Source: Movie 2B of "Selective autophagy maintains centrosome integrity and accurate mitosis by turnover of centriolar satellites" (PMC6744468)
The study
The authors use siRNA to deplete proteins needed for autophagy, such as ULK1 (an upstream regulator) or ATG7 (a more downstream factor), in human U2OS osteosarcoma cells, and examine centrosomes, spindles and chromosomes.

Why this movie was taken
It belongs to a live-imaging set comparing control, ULK1 and ATG7 siRNA. The cells stably express mRFP-α-tubulin (microtubules) and histone H2B-GFP (DNA). This file is a single greyscale panel labelled siULK1. The channel is not named in the frames; from its appearance it is most likely mRFP-α-tubulin, with DNA not shown. Imaging was on a fluorescence workstation with a 40x objective, starting 48 h after the first siRNA transfection; z-stacks were deconvolved and projected. Frames are 5 min apart; the printed clock runs from -5 to 220 min, with zero taken to be nuclear envelope breakdown, as in the matching figure. Scale bar 10 µm.

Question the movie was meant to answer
How are microtubules and spindle poles organised over time as a ULK1-depleted cell enters and goes through mitosis?

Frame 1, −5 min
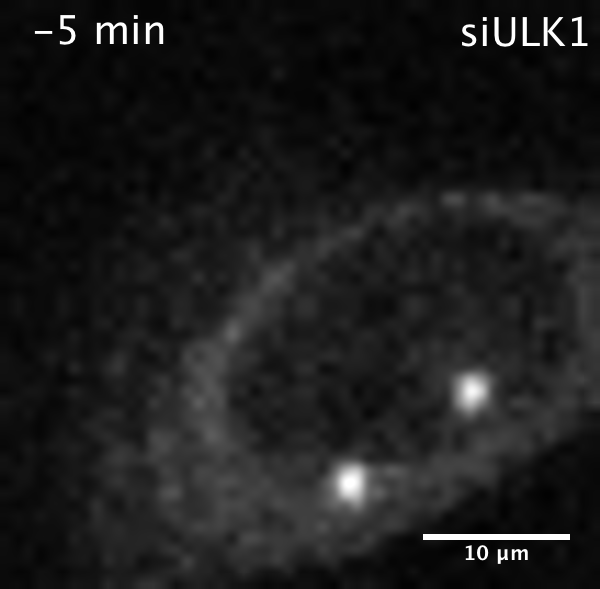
This human osteosarcoma cell is in late prophase, on the verge of opening its nucleus, with two microtubule-organising centres already apart. mRFP-α-tubulin, the likely marker here, is excluded from a large oval nucleus about 24 µm long and forms a dim cytoplasmic rim around it, so the envelope still appears to be a barrier. Two compact, intense foci, roughly 10 µm apart in projection, are most likely the centrosomes with their young asters. One lies at the nuclear edge and the other overlaps the nucleus, probably sitting on its upper or lower surface. These lengths follow the printed bar; the two-colour panel of the same frames (Movie 2A) prints a bar a third longer, so true sizes here and below may be only three-quarters as large.

Normally, a cell enters mitosis with two centrosomes, each a centriole pair in pericentriolar material. Mitotic kinases enlarge that material, which recruits γ-tubulin and nucleates more microtubules, while the motor Eg5 pushes the asters apart. The dim, diffuse tubulin elsewhere fits the dismantling of the interphase array.

The experiment asks whether losing ULK1, which helps start autophagy, disturbs this, for instance through surplus centrosomal material or extra poles; in mouse fibroblasts, silencing Ulk1 raises the share of cells with three or more centrosomes (PMC5473638). So far only two foci are evident, though each could hide clustered centrosomes, and tubulin cannot count centrioles.

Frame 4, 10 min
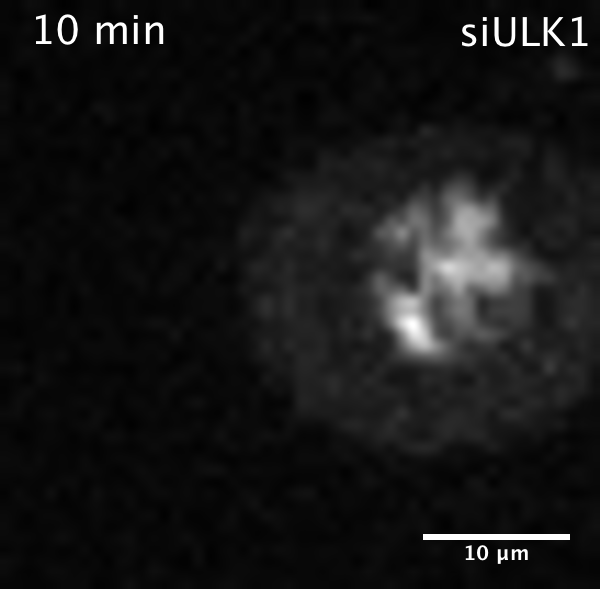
The cell has opened its nucleus and is in prometaphase, but its microtubules are collapsing into an irregular, branched array rather than a clear two-poled spindle. By 0 min, mRFP-α-tubulin fills the former nuclear space, confirming that the barrier has gone, and the cell rounds up over the next minutes. At 5 min both organising centres are bright and send bundles inward; one carries a long side arm. They draw together instead of apart, from about 10 µm at 0 min to 8 µm at 5 min, and by 10 min the one that is still a compact, elongated focus lies only about 5 µm from the main mass of the other, which has become several blunt lobes. In the DNA panel of this cell (Movie 2A), chromosomes form a rough shell around this short array.

Microtubule growth from centrosomes, and probably around chromosomes, would explain the rapid gain of polymer, while inward motor forces outweighing Eg5 could explain the collapse; tilt of the axis could shorten it in projection. The lobes could be extra poles forming, from surplus centrosomes or fragmented pericentriolar material, as ULK1 loss might cause. Early prometaphase is often untidy, but the matched control cell already has an oval two-poled spindle at 5 min and a chromosome plate at 10 min, so this cell has departed from normal assembly early.

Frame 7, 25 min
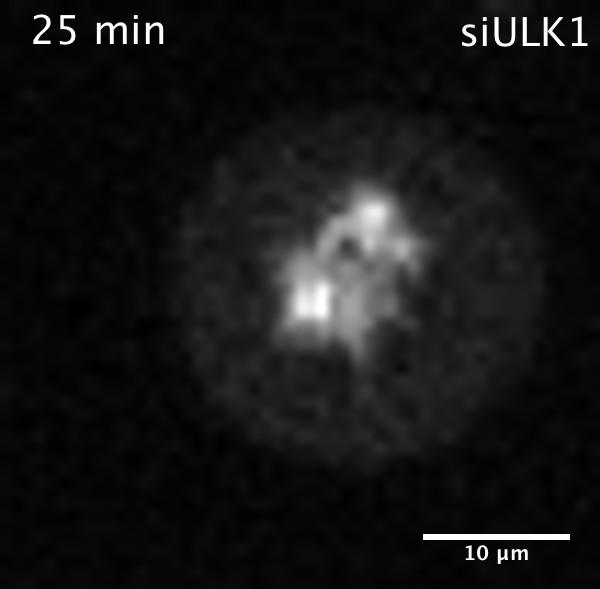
The cell is still in prometaphase 25 minutes after envelope breakdown, and its microtubules are being regathered into a short array without yet forming a clean bipolar spindle. At 15 min mRFP-α-tubulin forms a compact array with one dominant focus and several lobes, looped together by bundles, its main concentrations only about 6 µm apart. By 25 min most polymer is concentrated in two masses about 7 µm apart, joined by a curved bundle, while a smaller focus beside the upper mass and a faint spike beside the lower one remain. The rounded cell is about 24 µm across, and the DNA panel of the same cell shows chromosomes in a ring around the array, as expected when poles stay close together; no plate has formed, whereas the matched control cell has had one since 10 min.

Dynein and NuMA, which focus microtubule minus ends, and HSET, which helps cluster extra centrosomes, could be drawing the lobes together, with outward sliding by Eg5 still too weak or poorly directed to lengthen the axis. The lower mass shows a slight internal division, but too fine at this resolution to separate two centrosomes from one broad pole. The lobes' shifting positions weaken the idea that each is a stable pole, but persistent irregularity makes ordinary early-prometaphase untidiness less convincing. A tilted spindle remains possible.

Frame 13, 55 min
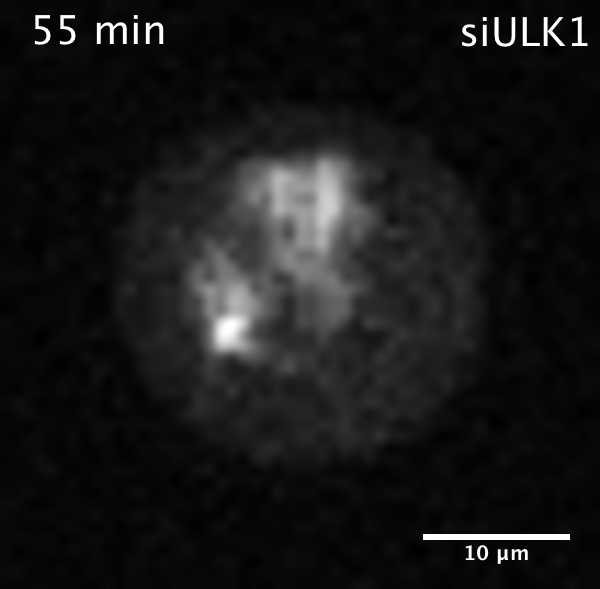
Nearly an hour after envelope breakdown, the cell still lacks a symmetric bipolar spindle, and its microtubules have split into two unequal domains. At 30 min mRFP-α-tubulin forms a looped array with bundles fanning from one apex; by 35 min it has three main concentrations, and from 40 min a gap opens. By 45 min the lower mass has become one compact focus with two arms, as expected of a focused or clustered pole. The upper domain stays broad, with side-by-side bundles at 55 min and a dim extension toward the cell centre. The domains now lie about 11 µm apart, up from 7.

Eg5 sliding and astral pulling could separate them. The upper domain may contain two poorly clustered poles or dispersed pericentriolar material, though a tilted half-spindle remains possible. The DNA panel of this cell shows the chromosomes stretching with the array into a two-lobed mass, one lobe clustered around each domain, instead of gathering on a plate between them. Neither an elongating cell nor a furrow is visible, while the matched control cell has separated its chromatids by 50 min. Unattached kinetochores are therefore probably keeping the spindle checkpoint active, although neither panel reports checkpoint signalling.

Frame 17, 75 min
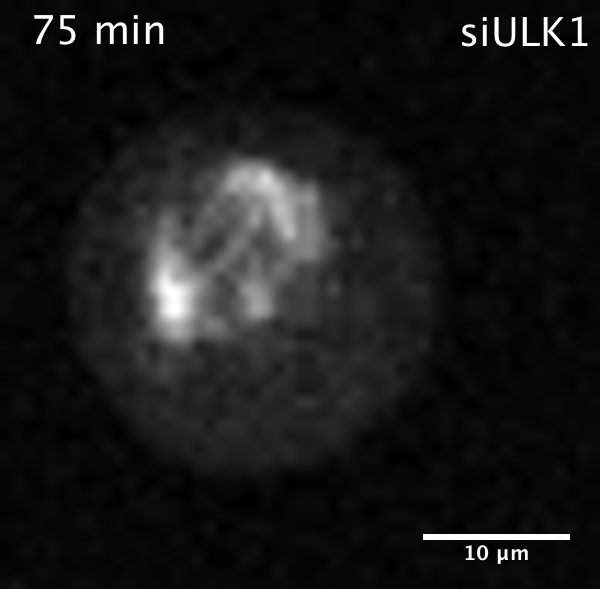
The cell is still in mitosis 75 minutes after envelope breakdown, and it keeps remodelling its spindle without settling on two stable poles. At 60 min the upper domain resolves into an arched cap of mRFP-α-tubulin with a separate compact focus beneath it, which favours more than one organising site there over a simple tilted half-spindle. The lower pole splays into a branched shape at 65 min, then narrows again by 70 min, as if minus-end focusing is working but is not holding. By 75 min the upper microtubules converge on an apex with several arms, and thin bundles cross to the lower pole about 10 µm away. A smaller, dimmer focus lies between the arms, perhaps a third pole or bundles seen end-on.

The bridging bundles could be partly antiparallel or kinetochore-bound, so the two domains are now connected. Poorly cohesive pericentriolar material or surplus centrosomes would explain such shifting poles. The cell stays round with no furrow, consistent with continued checkpoint arrest.

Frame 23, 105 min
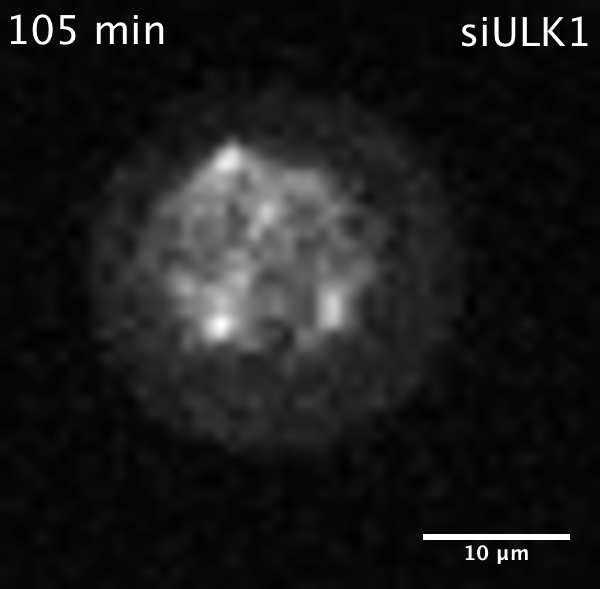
The cell briefly approaches a bipolar spindle, then shifts to a three-cornered array, still in mitosis 105 minutes after envelope breakdown. By 80 min the upper microtubules converge on one apex. The lower pole spreads into a curved band at 85 min, then refocuses by 90 min. At 95 min bundles arch between the two poles like the ribs of a barrel, so this cell can still build much of a two-poled spindle, but it does not align its chromosomes on it: the DNA panel shows a rounded clump with a few chromosomes beyond the apex and no plate. The barrel does not hold: at 100 min a small focus sits beside the lower pole, and by 105 min mRFP-α-tubulin marks three compact foci, 8 to 12 µm apart, around a fine meshwork.

The third focus may be an extra centrosome escaping clustering, or a fragment of pericentriolar material pulled away by spindle forces. It cannot be traced continuously to the side focus seen at 90 min, and spindle rotation could expose a bundle end-on. However, at 105 min it sits in a gap almost free of chromosomes, as a real pole would. The cell remains round and unfurrowed, and its unaligned chromosomes fit an unsatisfied checkpoint.

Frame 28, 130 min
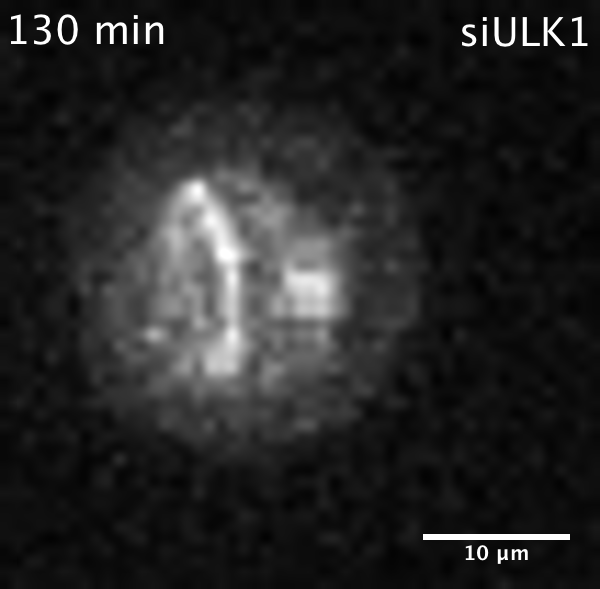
The cell keeps a third microtubule-organising region through 130 minutes, so its spindle now looks genuinely multipolar, though still unstable. mRFP-α-tubulin concentrates at two lower sites and the upper apex at 110 min. At 120 min the lower pole gathers a broad fan of bundles while the third region is diffuse; by 125 min that region is an elongated bundle with a bright end, and by 130 min a compact mass. The chromosomes answer to it: in the DNA panel they spread into a branched mass with arms running between the organising regions, and at 130 min a chromosome-poor notch surrounds the third one. This argues against one bundle seen end-on and favours an extra centrosome or pericentriolar fragment that escapes clustering, although tubulin and DNA cannot distinguish these.

The apex first holds a hairpin of short bundles, which probably include kinetochore fibres. By 130 min one thick bundle joins it to the lower pole about 12 µm away, perhaps by antiparallel crosslinking; its bright node may be overlap. At 125 min the cortex also pushes out a round cytoplasmic bleb about 6 µm wide, gone by 130 min, probably a brief weak point in the tense mitotic cortex. The poles have not moved decisively apart, no chromatids separate and no furrow forms, so checkpoint arrest probably continues.

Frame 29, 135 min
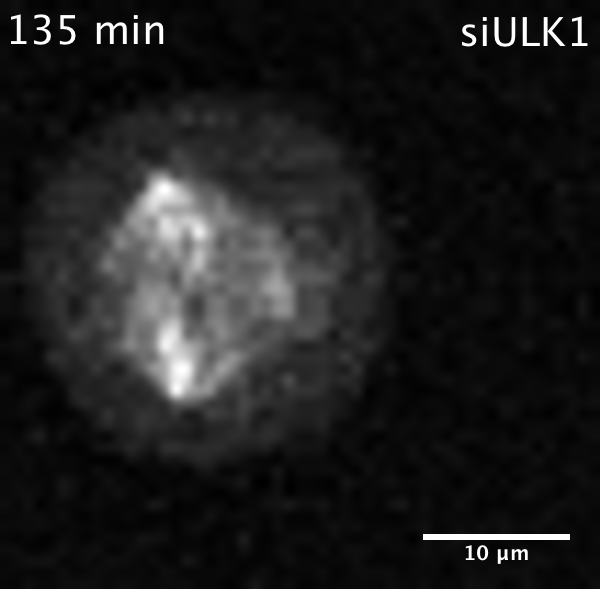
The cell swings back toward a two-poled spindle, with the third organising region weakened but not lost. In five minutes the thick bundle that tied the apex to the lower pole is gone. mRFP-α-tubulin now marks two tapered poles about 14 µm apart, up from 12, with bundles reaching inward from each, while a fine mesh fills a diamond between them. The third region keeps roughly its place in the cell but dims to a blunt corner, and a slanting bundle from the lower pole runs toward it.

Eg5 sliding with dynein and NuMA focusing could rebuild the main axis, although a change in spindle tilt could also lengthen it. The third site may have lost microtubules to the stronger poles, or moved partly out of focus. A similar barrel at 95 min did not last, so this is not yet stable bipolarity. The dark gaps along the middle may hold chromosomes, and the round, unfurrowed cell gives no sign of anaphase.

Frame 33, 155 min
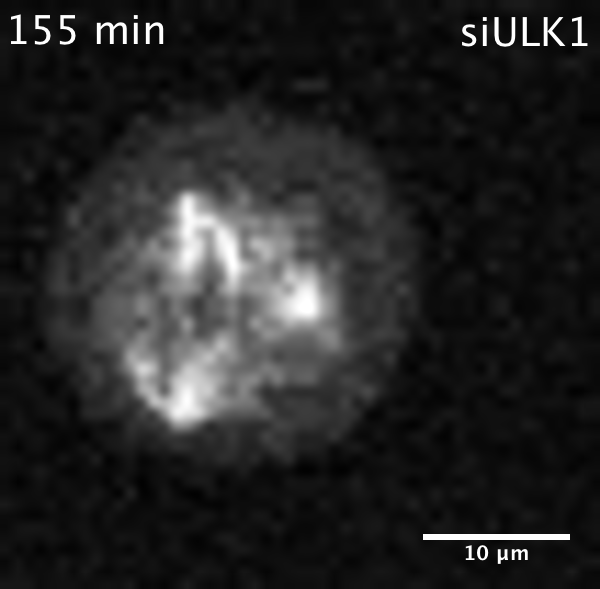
The cell holds its two main poles about 14 µm apart for 20 minutes, yet a third organising site on one flank regains strength, so the spindle is again three-cornered at 155 min. At 140 min mRFP-α-tubulin bundles arch smoothly between the main poles on one side, while on the other they are kinked outward to a short projecting bundle. That site is lobed and hooked at 145 min and a blunt edge at 150 min, then becomes a bright, compact focus 11 µm from each main pole. Its return in nearly the same place argues against its having been absorbed into a main pole at 135 min.

An extra centrosome or pericentriolar fragment that gains and loses microtubules would behave this way, although rotation or refocusing could exaggerate the swings. At the apex, two thick bundles diverge inward, probably including kinetochore fibres. Competing pulls could leave kinetochores wrongly attached and, as Aurora B releases them, prolong checkpoint arrest; the cell remains round and unfurrowed.

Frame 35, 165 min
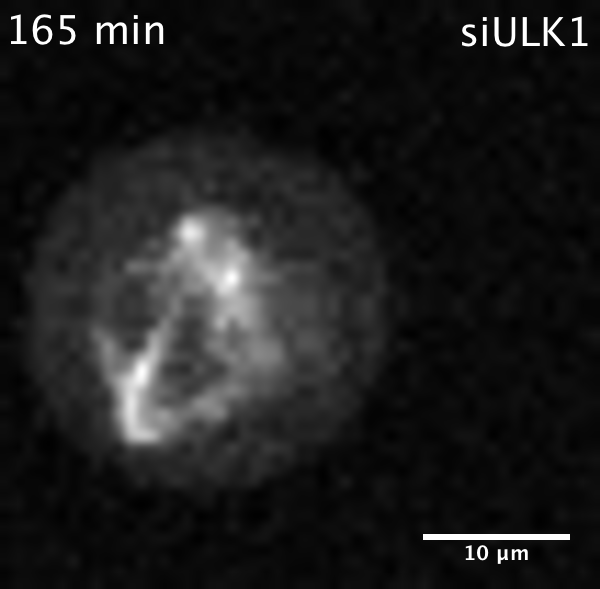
The cell keeps its two main poles about 14 to 15 µm apart, but the third organising site loses its focus again within ten minutes. By 160 min its compact mRFP-α-tubulin mass has opened into bundles looping around a dark gap, which may hold a chromosome. By 165 min it is a diffuse corner on the same flank, still joined to the lower pole by a fuzzy bundle. Losing minus-end focusing there, or having less pericentriolar material to anchor microtubules, could explain this, although tilt or focus may add to the dimming.

The main poles are also reshaped. The apex's two thick bundles give way to two small foci about 4 µm apart, either a splitting pole or one pole plus a bundle seen end-on. The lower pole narrows into a Y, with one arm reaching toward the apex. Such turnover suggests that kinetochore attachments remain unstable. The cell is still round, with no furrow or sustained pole separation, so checkpoint arrest probably continues.

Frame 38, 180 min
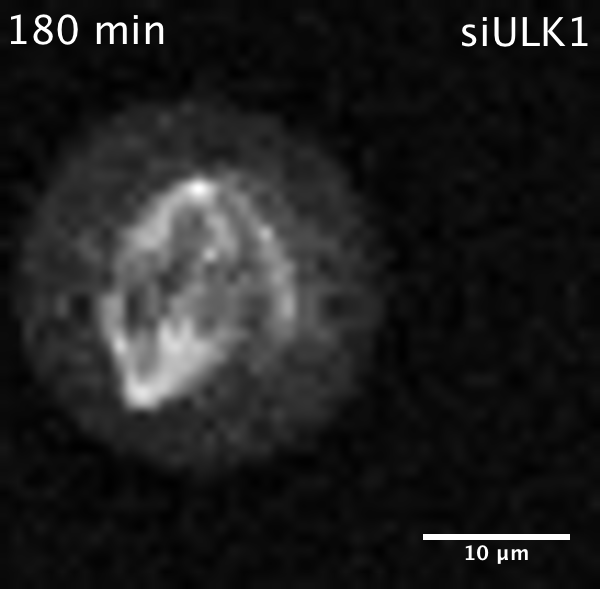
The cell rebuilds a mostly two-poled spindle three hours after envelope breakdown, while the third region loses its focus and becomes part of a long flank bundle. At 170 min the paired foci near the apex give way to one sharp pole with a thick band of mRFP-α-tubulin running down that flank, so the second focus at 165 min was more likely part of a bundle than half of a splitting pole. By 175 min this band looks separate from the apex, and the lower pole is reduced to one thick rod. Within five minutes that pole opens into a broad fan whose ends probably include kinetochore fibres.

The main poles remain about 14 to 15 µm apart, so the change is mainly in how microtubules are shared between them. The flank bundle still stops short of the lower pole, and a weak or out-of-focus third site could persist there. Better pole order does not bring chromosome alignment: the DNA panel shows a broad, nearly round mass filling most of the space between the poles, with stray chromosomes beside the lower one. With no plate, furrow or clear pole separation, checkpoint arrest probably continues.

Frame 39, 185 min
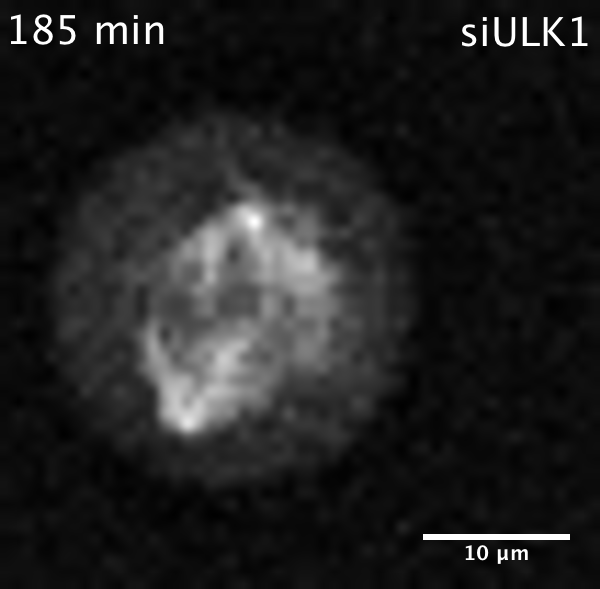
The cell keeps its two main poles about 14 µm apart and now draws the flank microtubules closer to the apex, so the spindle looks more like two facing half-spindles, but without a chromosome plate between them. The narrow flank bundle of mRFP-α-tubulin becomes a broad, diffuse band with a shoulder that merges with the apex's bundles, and no compact third focus is visible. Dynein and NuMA, or HSET-driven clustering, may be pulling these microtubules toward the apex pole, although tilt or overlap could make the same join. The band still runs past mid-spindle without clearly reaching the lower pole, so a weak third site cannot be ruled out.

Short bundles from the apex and a thinner, more ragged fan from the lower pole run into a chromosome mass that the DNA panel shows to be almost as wide as it is long, so the two half-spindles are not yet holding chromosomes at a shared equator. A faint strand from the apex toward the cortex is probably astral. The unchanged pole spacing, unseparated chromatids and absence of a furrow argue against anaphase, so checkpoint arrest probably continues.

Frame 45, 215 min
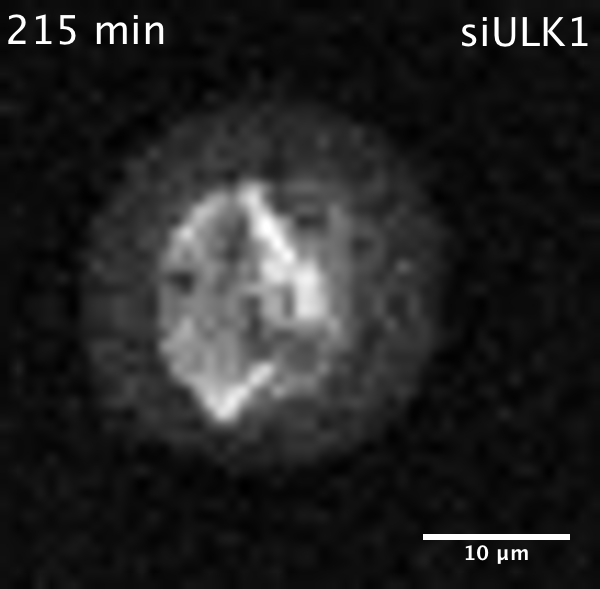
The cell nearly completes a bipolar array of microtubules, then loses it again, and is still in mitosis 215 minutes after envelope breakdown. At 190 min mRFP-α-tubulin bundles run almost pole to pole, with two small clumps outside the main body, yet the DNA panel shows chromosomes still heaped between the poles rather than on a plate. By 195 min the lower pole has shifted most of its polymer into one thick rod, and by 200 to 205 min the apex is diffuse while flank microtubules loop around a dark gap that holds chromosomes. The cytoplasm looks fainter then only because each frame is scaled to its brightest structure, now the rod; measured against the cytoplasm, the apex still weakens by roughly a quarter, so its loss of focus is probably real.

The apex regains foci at 210 min, and by 215 min it sends a thick bundle about 9 µm to the flank, while the lower pole forms a V. So the flank merger suggested at 185 min did not last. Main poles stay about 15 µm apart, so pole separation persists while focusing and attachments probably keep turning over. The matched control cell reached anaphase by 50 min; this round, unfurrowed cell is probably still checkpoint-arrested, with its fate unresolved.

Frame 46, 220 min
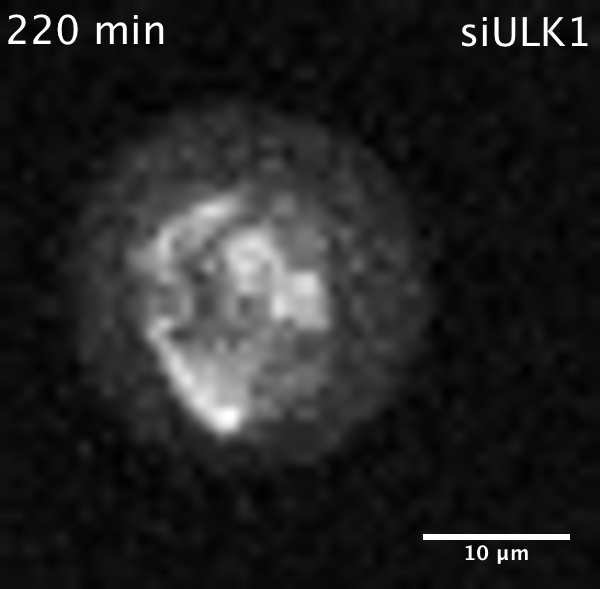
The cell ends the movie still in mitosis, 220 minutes after envelope breakdown, with its spindle disorganised again. The thick apex-to-flank bundle breaks up within five minutes. mRFP-α-tubulin now forms an arc bending from the apex down the opposite flank, a looped inner mass, and a broad block that persists at the third site about 10 µm from the lower pole. Only the lower pole stays sharply focused, and it has lost its inward arm while a bundle about 8 µm long strengthens along its outer edge.

Bundles probably detach, depolymerise and regrow as attachments fail, although rotation could contribute. The cell has no furrow or midzone, and its chromosomes, in the DNA panel, remain one unaligned mass, so checkpoint arrest remains the likeliest state and its fate is unknown.

Overall, this cell separates two main poles but repeatedly fails to hold microtubules in a bipolar array, with a recurring third site and chromosomes that never form a plate. A control cell in the same series aligned by 10 min and divided within an hour, while an ATG7-depleted cell also kept three poles, so reduced autophagy is a plausible common cause. Surplus centrosomes or poorly cohesive pericentriolar material would fit; centrosome markers, more cells and a rescue are needed to tell.

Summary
A dividing cell turns two centrosomes into spindle poles. Motors push the poles apart and gather microtubule minus ends, while kinetochores must attach correctly before the checkpoint permits anaphase. This ULK1-depleted cell enters mitosis with two compact organising foci beside or over an intact nucleus (−5 min) and opens its nucleus by 0 min. It rounds up, but its foci draw together, from about 10 to 5 µm, into a lobed, branched array (10 min) ringed by chromosomes, then move apart as two unequal microtubule domains (25 to 55 min). It nearly forms a two-poled barrel at 95 min, but three foci are present at 105 min. From 135 min it holds two main poles about 14 to 15 µm apart. A third site on one flank focuses at 155 min, loosens by 165 min, blends into a flank bundle around 180 to 185 min and is a broad block again at 220 min. Near-bipolar arrays at 180 and 190 min also fail. The DNA panel of the same cell (Movie 2A) shows that chromosomes never form a plate or separate. No furrow appears, so the cell is probably checkpoint-arrested, with its fate unknown. Lengths follow this file's bar; the bar in Movie 2A, which fits the sampling of the control and ATG7 movies, would make them about a quarter smaller (main poles near 11 µm).

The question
The movie answers this partly. For this cell, it shows well that microtubules start from two foci, become irregular soon after nuclear envelope breakdown and never settle into a lasting bipolar spindle. Pole organisation alternates between two-poled (95, 135, 180 and 190 min) and three-cornered (105, 130, 155 and 220 min). The frames at 10, 55, 105, 155 and 220 min show the disorder best. The control cell (Movies 1A and 1B) has a two-poled spindle at 5 min, a plate at 10 min and anaphase at 50 min, and an ATG7-depleted cell (Movie 3B) keeps three poles to 230 min. The movie cannot show whether the third site is a whole centrosome, a fragment of pericentriolar material or an acentrosomal cluster, and tilt in projection may exaggerate some changes. One cell per condition, without centrosome markers or rescue, cannot establish that ULK1 loss is the cause.

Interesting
1. The third site fades and returns on roughly the same flank (130, 155 and 220 min), and at 105, 130 and 155 min it sits in a chromosome-poor notch, as a pole would. An organiser may persist while its microtubule load varies. Silencing Ulk1 gives mouse fibroblasts extra centrosomes (PMC5473638), so one could be present here. Confidence is moderate, because rotation or refocusing could contribute. Live centrin and pericentrin markers with full z-stacks would distinguish a centrosome from a fragment.

2. The main poles stay about 14 to 15 µm apart from 135 to 215 min while their bundles are repeatedly rebuilt; by the Movie 2A bar this is close to the control's metaphase spacing of 10 to 11 µm. Pole separation may therefore be maintained when focusing or attachment fails. Confidence is moderate for the steady spacing, low for its absolute size and the mechanism. Three-dimensional pole tracking, photoactivatable tubulin and NuMA imaging, with brief Eg5 inhibition, would test it.

3. Irregularity appears by 10 min, when the control already has a plate, but three distinct, well-separated foci appear only at 105 min. Early disorder may cause the delay, while long arrest may then split poles, as in RPE1 cells, where mitotic delay disengages centrioles and fragments centrosomes over time (PMC5474744). Confidence is low. Holding control cells in metaphase with a proteasome inhibitor for matched times, and counting centrioles, would separate cause from consequence; siRNA-resistant ULK1 would test specificity.

